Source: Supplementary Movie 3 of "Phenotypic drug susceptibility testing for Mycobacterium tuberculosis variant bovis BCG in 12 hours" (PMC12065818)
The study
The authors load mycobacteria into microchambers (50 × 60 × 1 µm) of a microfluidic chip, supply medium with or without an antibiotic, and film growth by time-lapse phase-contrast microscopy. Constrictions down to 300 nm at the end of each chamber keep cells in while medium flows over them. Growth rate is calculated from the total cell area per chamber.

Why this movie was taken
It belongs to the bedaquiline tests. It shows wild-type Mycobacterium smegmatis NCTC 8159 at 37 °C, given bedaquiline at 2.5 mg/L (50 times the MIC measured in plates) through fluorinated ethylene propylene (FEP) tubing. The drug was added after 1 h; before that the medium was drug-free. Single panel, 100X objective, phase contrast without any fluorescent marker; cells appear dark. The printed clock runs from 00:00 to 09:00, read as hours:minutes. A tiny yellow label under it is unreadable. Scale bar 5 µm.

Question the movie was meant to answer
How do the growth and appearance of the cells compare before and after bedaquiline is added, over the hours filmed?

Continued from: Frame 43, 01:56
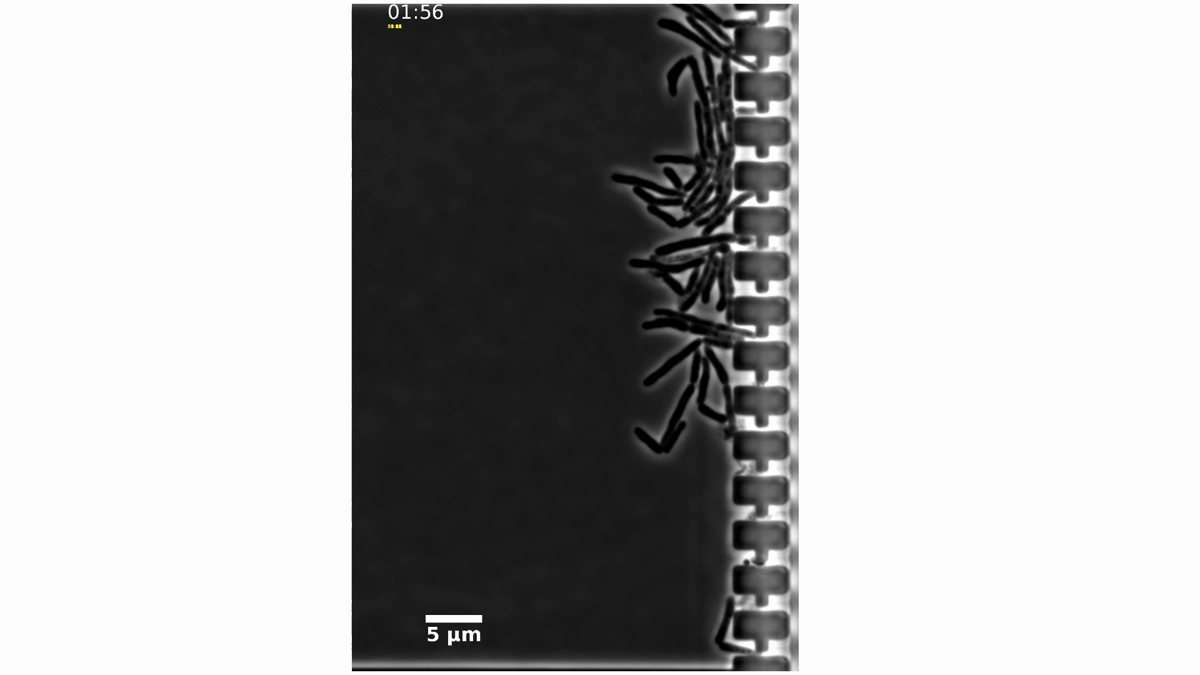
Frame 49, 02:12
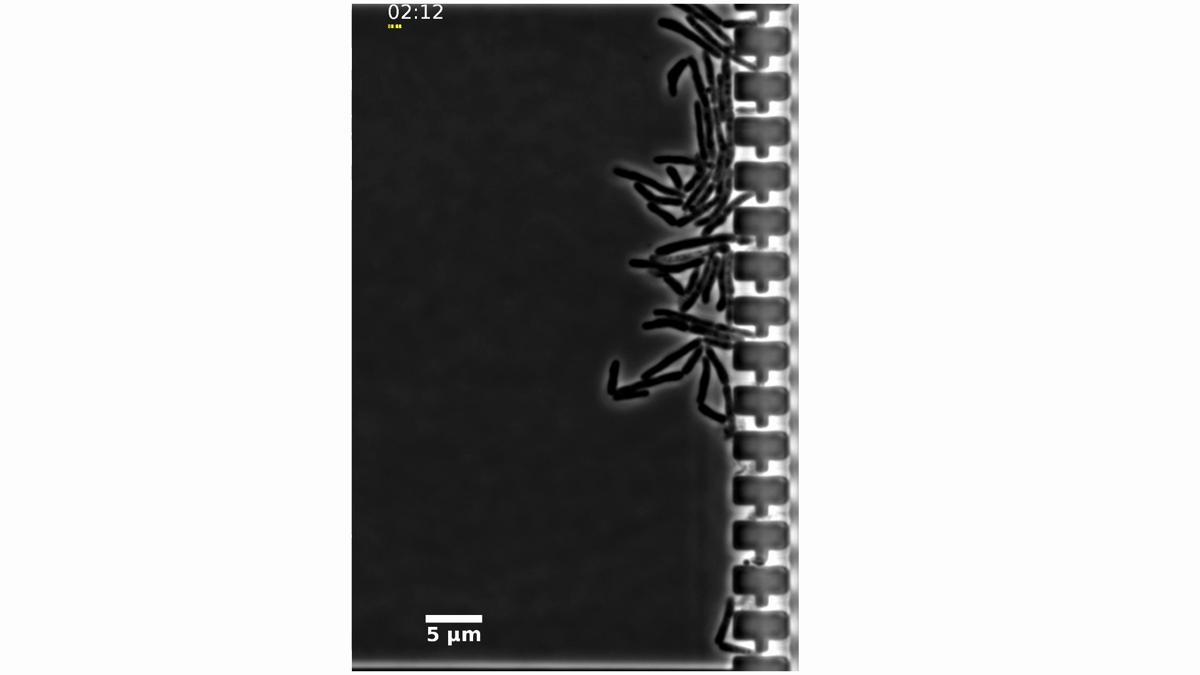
The bedaquiline-treated colony remains growth-arrested, while its one loosely held chain is moved passively again. Sixteen minutes at the assumed three-hour doubling should add about 0.3 µm to a 5 µm rod, yet the slanting and lower groups hold their tips to within about 0.1 µm. That extends the near-standstill to roughly an hour and makes a brief disturbance from the medium change a weaker explanation. Continued block of ATP synthase fits better.

The lowest outer chain swung its elbow about 7 µm between 02:00 and 02:04, stopping against the neighbouring rod and nudging it by several degrees. The chain flexed further where its inner rods meet, but its terminal V kept an angle near 90°. Flow probably turned attached sisters about this flexible link; it need not mean a new division. The upper cluster's leading rod only tilted, by 0.6 µm at its tip, after 02:08.

The cells stay dense, with no new lysis, so viability remains undecided.

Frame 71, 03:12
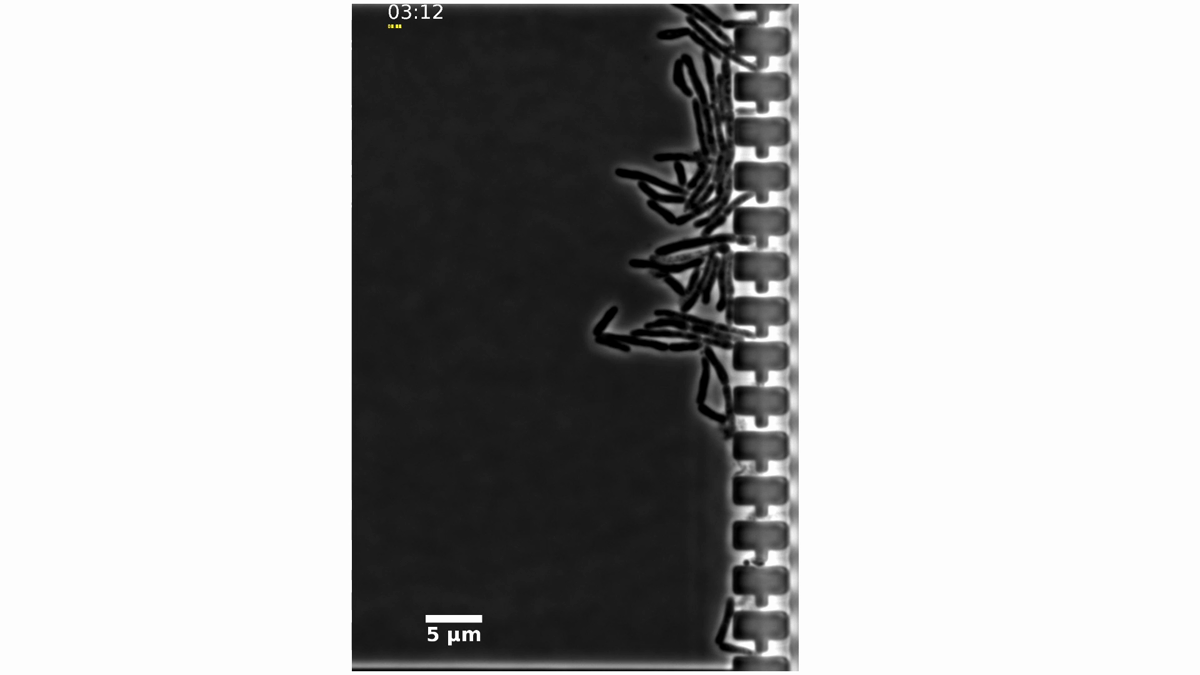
The colony stays growth-arrested two hours after the scheduled switch, now over an interval long enough to make the arrest convincing. At the assumed three-hour doubling, an hour should add about 1.3 µm to a 5 µm rod, yet the exposed tips of the upper, slanting and lower groups hold to within about 0.2 µm. A continuing block of ATP synthase would explain this, with no sign that glycolysis restores growth.

Arrested cells nevertheless bend at joints. Between 02:24 and 02:28 a long, straight rod at the chamber's near end folds by about 40° at one point, its outer 3 µm swinging over, and then holds that angle. A single lasting step resembles V-snapping at a septum finished before arrest, driven by stored wall stress and turgor rather than new wall, though flow could also fold a flexible joint.

In a separate step after 03:08, the outer chain's elbow swings about 6 µm, laying its inner rods against the lower pair, while its terminal V turns almost as a unit and the upper cluster's hooked rod folds inward. Two distant groups moving together suggest a shared flow disturbance.

The rods remain dense, unlike the persistent pale ghost. Intact outlines do not prove viability: in *M. tuberculosis*, killing by bedaquiline is delayed [PMC7705017].

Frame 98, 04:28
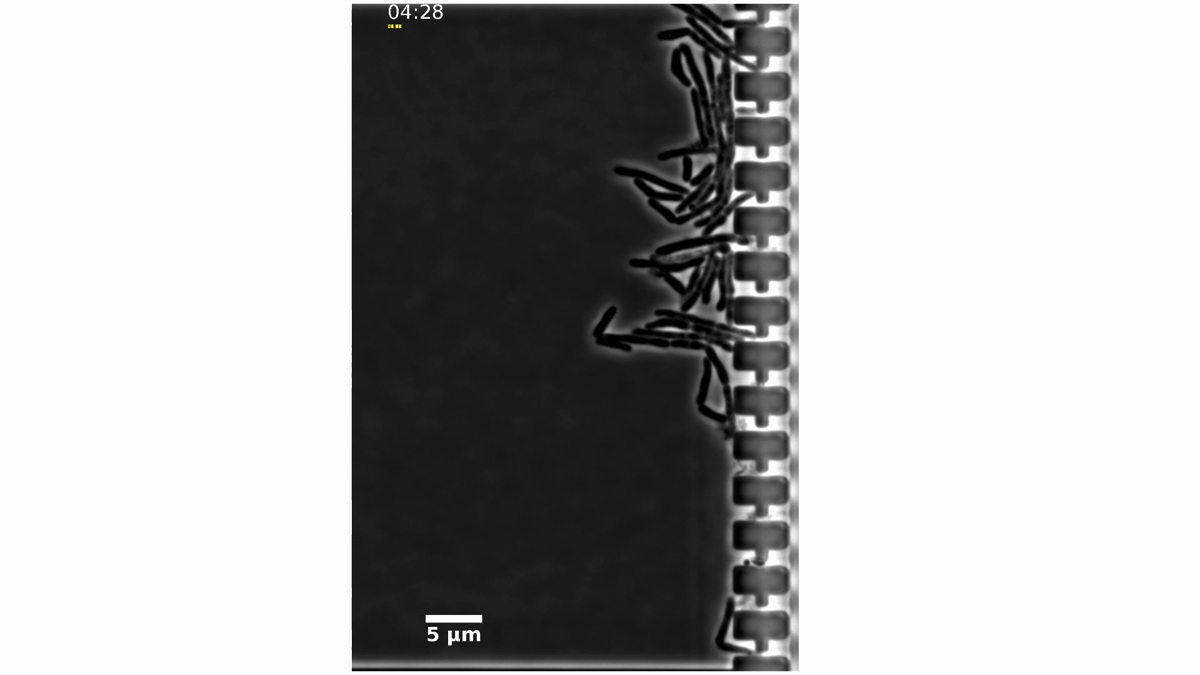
The cells remain growth-arrested almost three and a half hours after the scheduled switch to bedaquiline. At the assumed three-hour doubling, these 76 minutes should have added about 1.7 µm to a 5 µm rod, and the colony should have more than doubled in cell area since the drug was due. Instead, the leading tip of the upper cluster and those of the slanting and lower groups hold to within about 0.3 µm. The simplest reading is that ATP synthase stays blocked and the cells have not switched to an energy supply that can fund wall growth.

The remaining shifts are small and local. The outer chain settles flatter against the lower pair by 03:24, then holds, its terminal V intact. In the upper cluster, a short rod drifts about 0.7 µm toward the constrictions, mostly after 03:52, as its neighbour tilts, and the hooked rod's bend shifts by about 1 µm. Slow packing or flow probably explains these; slight residual growth there cannot be excluded.

No new ghost is evident, so viability remains open.

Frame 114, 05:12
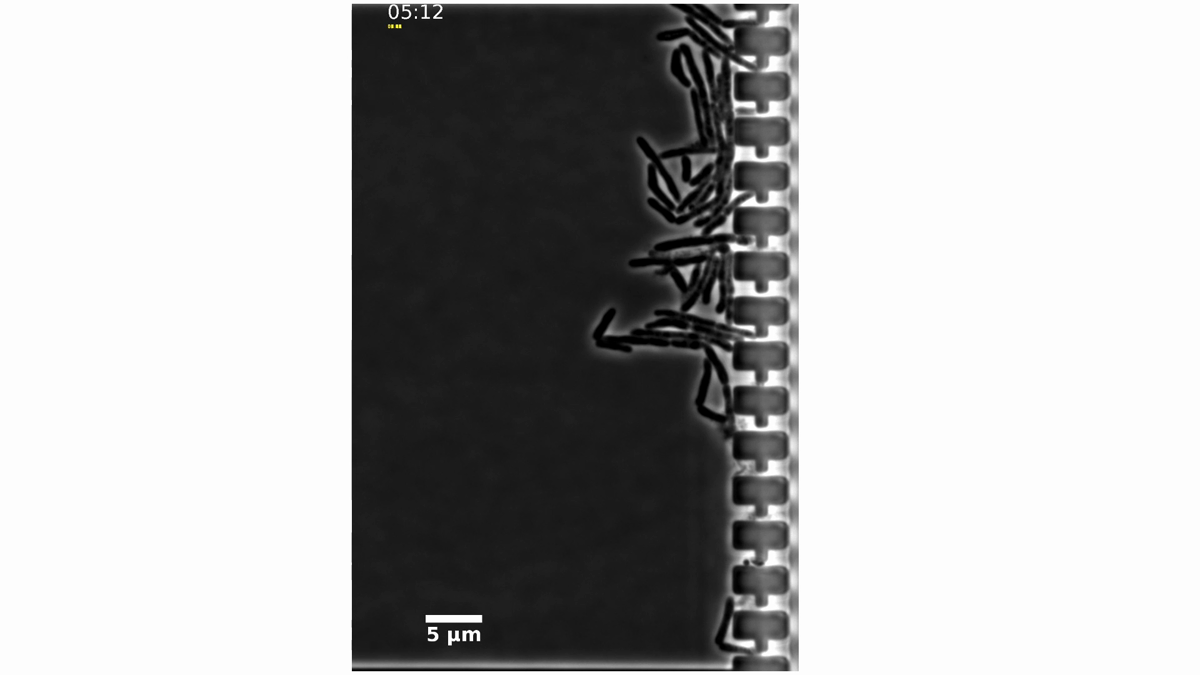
The cells remain growth-arrested four hours after the scheduled switch to bedaquiline, but two groups rearrange. At the assumed three-hour doubling, 44 minutes should add about 0.9 µm to a 5 µm rod, yet exposed tips of the slanting and lower groups barely advance, so blocked ATP synthase remains the best explanation.

Between 04:28 and 04:36 the slanting group's long curved rod straightens. Within 20 minutes a notch shows that it is two cells end to end, about 4 and 3 µm long, the inner one staying straight while the outer tip keeps its place. Its thick neighbour turns in the same step and the ghost's grainy remains shift between them. A septum was probably already there; separation by stored wall stress or a push from the neighbour would need no growth.

Between 04:56 and 05:04 the upper cluster's leading rod swung by roughly 35°, its free tip moving about 3.5 µm while its inner end barely shifted and its length stayed near 6.5 µm. A short outer segment beneath it turned upright in the same step, making a sharper bend with the rod below, and both then held still. Flow or lost adhesion probably turned them together.

No new ghost appears; the cells stay dense, which still does not prove viability.

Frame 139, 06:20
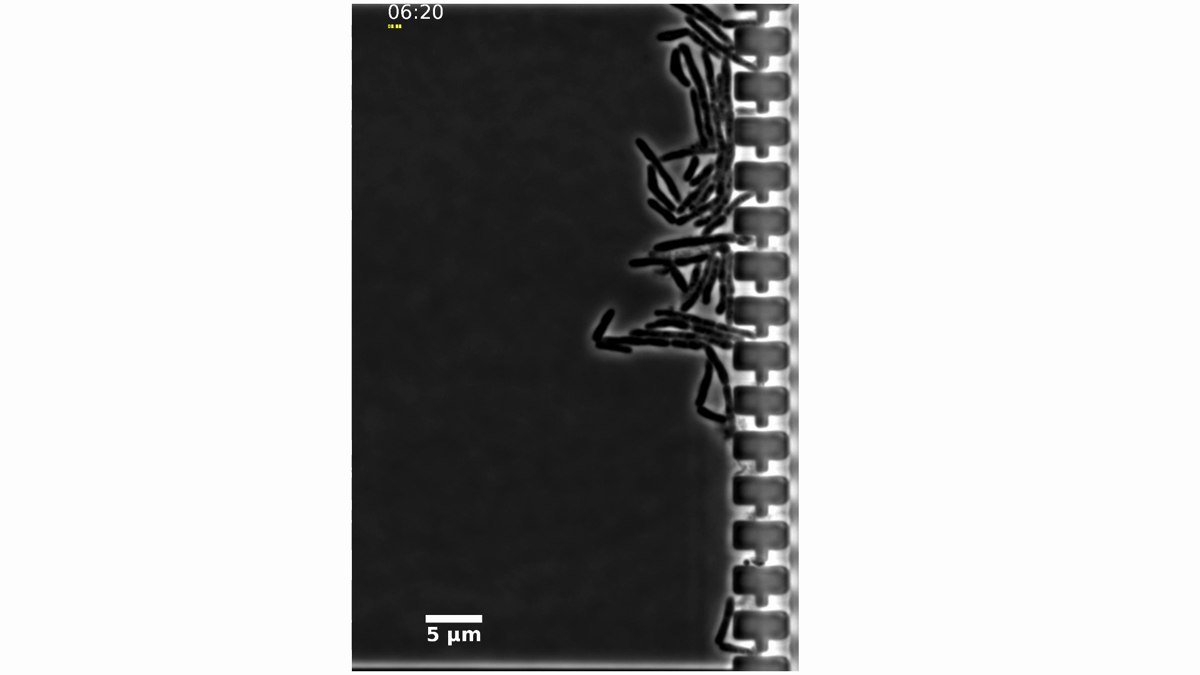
The colony remains growth-arrested more than five hours after the scheduled switch to bedaquiline, with no sign of recovery. At the assumed three-hour doubling, these 68 minutes should have added about 1.5 µm to a 5 µm rod, yet the exposed tips of the upper, slanting and lower groups hold to within about 0.2 µm. The outer chain and its terminal V also keep their shape. The cells have evidently not adapted enough to resume wall growth while drug is supplied, so a sustained energy shortage from blocked ATP synthase still fits.

The one clear movement is the short segment in the upper cluster, which had turned upright earlier. After 05:48 it leans back by about 30°, its upper end tipping toward the constrictions, with no visible lengthening. This reversal favours a loose cell being turned by flow over delayed V-snapping, which would open a joint once.

No new ghost is evident, so arrest without visible lysis continues and viability stays open.

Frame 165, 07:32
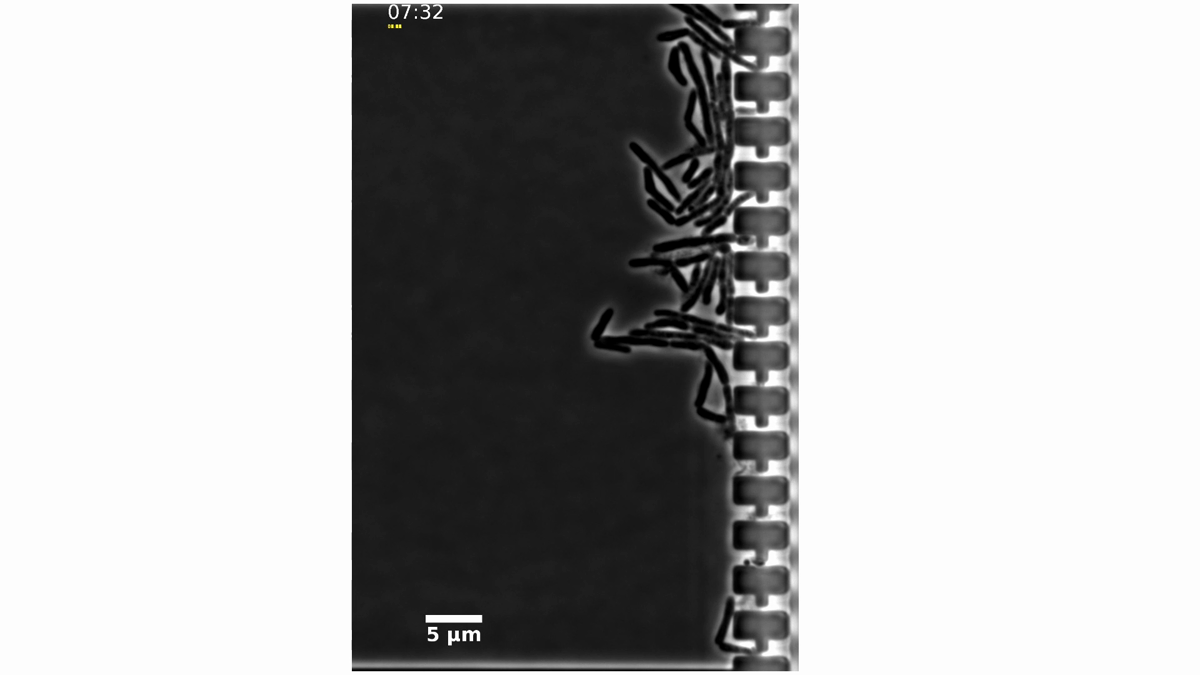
The cells remain growth-arrested six and a half hours after the scheduled switch to bedaquiline, although one joined pair now bends sharply. At the assumed three-hour doubling, these 72 minutes should have added about 1.6 µm to a 5 µm rod, yet the exposed tips of the slanting and lower groups hold to within about 0.3 µm. Continued block of ATP synthase still fits.

After 07:24, a nearly straight outer rod above the leading rod folds, reaching roughly 50° by 07:32. Its elbow moves about 1 µm away from the constrictions, with no clear gain in length. That resembles the pre-drug bend at 01:00 and the near-end fold at 02:28, so it may be late V-snapping at a septum finished before arrest, powered by remaining turgor. If so, it would be mechanical separation, not resumed growth. Shifting neighbours or flow could also have bent the rod: the leading rod and the short segment beside it shift slightly just beforehand, between 07:20 and 07:24.

No new ghost is evident, so viability stays open.

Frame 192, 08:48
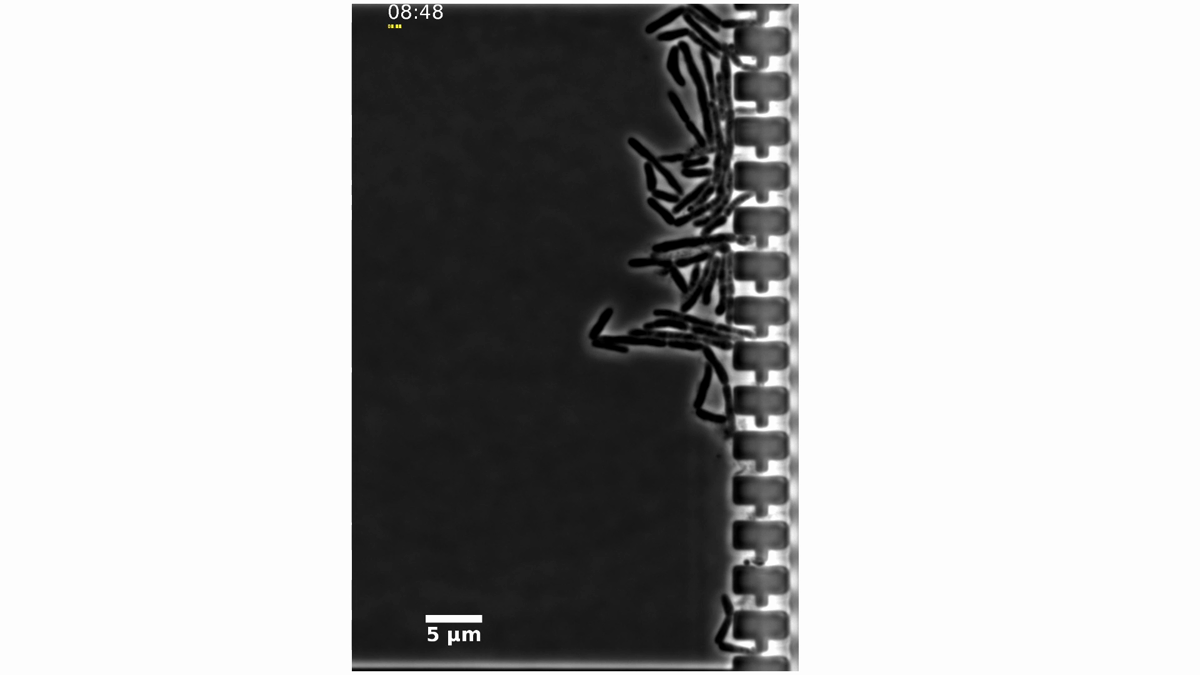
The cells remain growth-arrested nearly eight hours after the scheduled switch to bedaquiline, yet joints keep opening. At the assumed three-hour doubling, these 76 minutes should have added about 1.7 µm to a 5 µm rod, but the slanting and lower groups hold their tips almost exactly. A sustained energy shortage from blocked ATP synthase still fits.

Between 08:00 and 08:04 the isolated far-end rod bends at a second place: its outer 2 µm tips the other way and a pale notch marks the joint, which then holds. At the chamber's near end, a rod that lay at the edge of view by 07:40 has swung its outer 4–5 µm into the chamber by 07:48, hinged at a sharp elbow, and slowly turns a further 2 µm. Single lasting bends like the first resemble V-snapping at septa finished earlier; flow could also act.

Flow or neighbours clearly flex some joints. The pair that folded above the leading rod straightens by 08:28, swings out until 08:40, its upper tip about 3.5 µm from the start, then partly returns by 08:48. That reversal weakens my case for late V-snapping at 07:32. The upper cluster's short segment turns nearly crosswise by 08:16.

No new ghost is evident. Growth has stopped for hours without visible lysis, but regrowth in drug-free medium or a viability test would be needed to show whether the cells survive.

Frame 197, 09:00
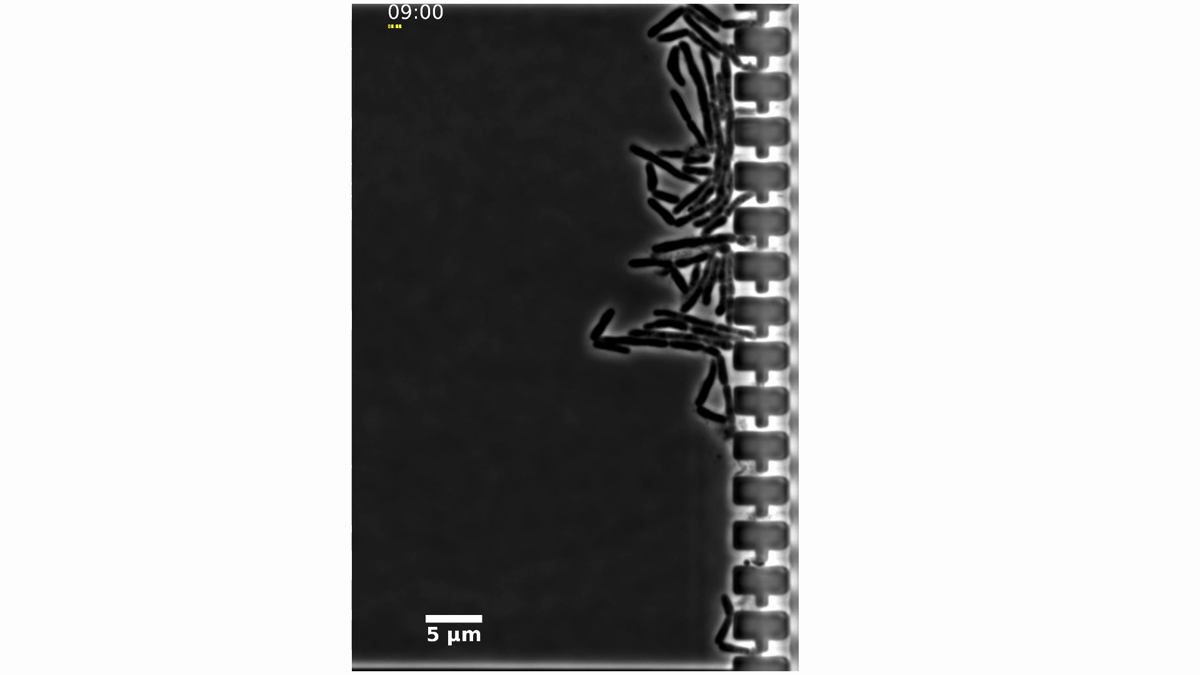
The bedaquiline-treated colony ends growth-arrested, with only local movements. The upper cluster's leading rod pivots about its outer end between 08:52 and 08:56, turning by about 20° as its inner end swings almost 2 µm. Its length is about the same as before the swing, so flow or lost contact with neighbours probably turned it. Between 08:56 and 09:00 a rod of the lower group, beside the outer chain's base, bends at a new point near its upper end. That could be one more preformed septum giving way, or simple flexing; the next minutes are not filmed.

Twelve minutes is too short to measure growth. At the assumed three-hour doubling, however, eight hours should have enlarged the colony about sixfold. Instead its area is within a few per cent of that at 01:00, after rods lengthened by about a fifth in the drug-free hour. Sustained block of ATP synthase best explains this. No untreated chamber is shown here, but one of the same strain, filmed separately by these authors, kept growing for four hours.

Grainy material among the upper cluster's short rods, at the inner end of the crosswise rod, was there before treatment, so it is not evidence of drug-induced lysis. Most cells remain dense: arrest is clear while survival is undetermined.

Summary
*M. smegmatis* rods are known to elongate near their poles and divide by septa whose sisters can stay hinged together. Wall synthesis needs ATP, much of it made by the synthase that bedaquiline blocks. From 00:00 to 01:00, drug-free cells were rearranged, partly by flow, but also grew: a rod traceable from end to end lengthened from 5.8 to about 7.1 µm, close to a three-hour doubling, and exposed tips crept outward. Sharp bends at fixed joints, the clearest by 01:00, suggested V-snapping after septation. Growth then stopped within minutes of the scheduled switch: from 01:04 the tips facing open chamber stood still, and colony area stayed within about 5% until 09:00. Later movements turned or folded rods without lengthening them. Most cells stayed dense. An energy shortage too severe for wall growth explains this best, although ATP was not measured.

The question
Largely yes. Before bedaquiline the cells grew and apparently divided, although rearrangement and cells moving into view blur the colony's rate. After it, growth became undetectable almost at once and did not return in eight hours, when a three-hour doubling would have given about a sixfold increase. Appearance changed little: most rods remained dense and outlined, without swelling or widespread lysis. The movie cannot time the drug's arrival, exclude very slow growth, show viability, or alone prove that bedaquiline caused the arrest. An untreated chamber of the same strain in another of the paper's movies kept growing for four hours, which argues against growth in the device stopping by itself but does not test the medium change.

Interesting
Growth stopped abruptly, with no visible run on reserves or glycolysis. In acetate-grown *M. smegmatis*, bedaquiline cut ATP by over 90% within 30 minutes without loss of viability [PMC6606801]. Growing cells may have little spare ATP, or restrict growth before it runs out. I am sure of the arrest, less sure of its cause, since the medium change came at the same time. An ATP reporter, a dye marking drug arrival, and a drug-free medium switch would separate these.

Joints kept bending during arrest: near-end rods at 02:28 and 07:48, a curved slanting rod resolving into two cells after 04:36, an upper pair at 07:28, the far-end rod at 08:04. Septa finished earlier may give way mechanically without elongation, but the upper pair straightened by 08:28, so flow also flexes joints; confidence is moderate at best. Membrane and wall-synthesis labels, with flow paused, would test this.

Most cells kept their density for eight hours, and the one probable ghost was there from the first frame. Arrested cells may retain their envelopes and some turgor, or be dead without lysing. A permeability dye and drug washout with single-cell regrowth would decide.

